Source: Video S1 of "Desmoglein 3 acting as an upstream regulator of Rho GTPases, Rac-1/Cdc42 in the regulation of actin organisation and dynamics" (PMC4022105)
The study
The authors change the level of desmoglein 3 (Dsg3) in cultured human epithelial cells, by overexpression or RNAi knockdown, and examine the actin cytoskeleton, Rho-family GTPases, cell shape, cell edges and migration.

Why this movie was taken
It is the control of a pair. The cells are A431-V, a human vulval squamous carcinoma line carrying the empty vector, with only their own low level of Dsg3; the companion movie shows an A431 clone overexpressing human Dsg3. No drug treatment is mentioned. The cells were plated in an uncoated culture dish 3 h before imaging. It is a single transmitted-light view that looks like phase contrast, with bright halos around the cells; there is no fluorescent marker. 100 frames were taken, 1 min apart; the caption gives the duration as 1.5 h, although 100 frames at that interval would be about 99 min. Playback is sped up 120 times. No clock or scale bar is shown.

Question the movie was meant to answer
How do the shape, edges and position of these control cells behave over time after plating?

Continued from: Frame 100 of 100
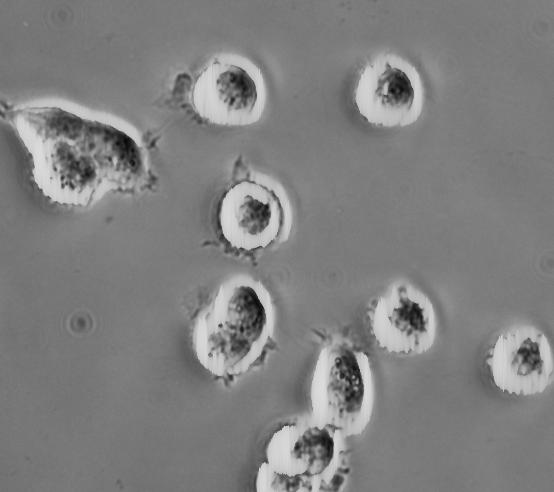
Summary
These freshly plated carcinoma cells probe weakly gripped plastic: actin polymerization probably drives their short-lived ruffles and spikes, while cortical contraction and poor anchorage probably return them to a round shape. From 0 to about 35 min, ruffles switch sides within minutes and first touches break. The right-edge cell drifts early, spreads a ribbed skirt from about 31 min and is flattest near 44 min. It regains a thick halo by about 50 min, still ruffles until about 60 min, then stays round.

The long-rounded central cell elongates from about 37 min and has cleaved to a thin neck by about 45 min. Its daughters remain together, form a seam by about 61 min, resume ruffling at about 70–73 min, and from about 80 min turn as a unit, roughly a quarter turn in ten minutes.

The left trio stays cohesive and becomes the flattest group, mainly after about 75 min. The right-hand group repeatedly parts and rejoins while its large cell moves down by more than one diameter, although its right member ends near where it started. At 99 min most single cells remain round. The underlying forces and adhesion molecules were not measured.

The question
The movie answers this partly. Most single control cells stay tall and round, protruding briefly at changing sites (frames 1, 26, 52, 74 and 100). The upper right and upper middle cells finish within a fifth of a diameter of where they began. The lower cells of the right-hand group shift downward, and the right-edge cell moves mainly while apparently loosely attached. Contacts between separate cells mostly last a few minutes, the longest clear one about six (frames 85–90), but the trio and the daughters hold together (frames 74 and 100). The halos hide true margins, there is no scale bar, and about a dozen cells in one field cannot give reliable averages.

The companion field of Dsg3-overexpressing cells looks different from its first frame: many cells are already flatter and more angular, with thinner halos. Published work on A431 cells overexpressing Dsg3 also reports pronounced protrusions, faster migration and less E-cadherin (PMC2997060). One field each, perhaps with different optics, does not prove that Dsg3 causes the difference; that needs quantification.

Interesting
The elongated body begins as two lobes. Between about 30 and 50 min its ruffling upper lobe thins into a crescent over the smooth round one, which ends inside a second rim that no other round cell shows (frames 5, 33, 52, 74 and 100). This could be a cell-in-cell structure: entosis can be triggered in carcinoma cells by matrix detachment and needs ROCK activity (PMC4091095), and in an adherent line it followed division of the inner cell (PMC5505699), which is not seen here. One cell lying on another, or a single domed cell, is also possible. Confidence is moderate that two cells are involved and low that one is enclosed. Two-colour membrane labelling with confocal stacks would distinguish these, and ROCK inhibition would test for entosis.

The daughters' clear seam at frame 74 is lost by frame 100. Overlap or closer contact is likeliest, but furrow regression giving a binucleate cell is possible. Confidence is low. Membrane and histone reporters, followed for longer, would decide.

The trio flattens more than the single cells, so lasting contact may aid spreading. Confidence is low to moderate: this is one cluster, and the right-hand group spreads less. Spread area could be compared across many singles and clusters, with cadherin blocking or Dsg3 knockdown.

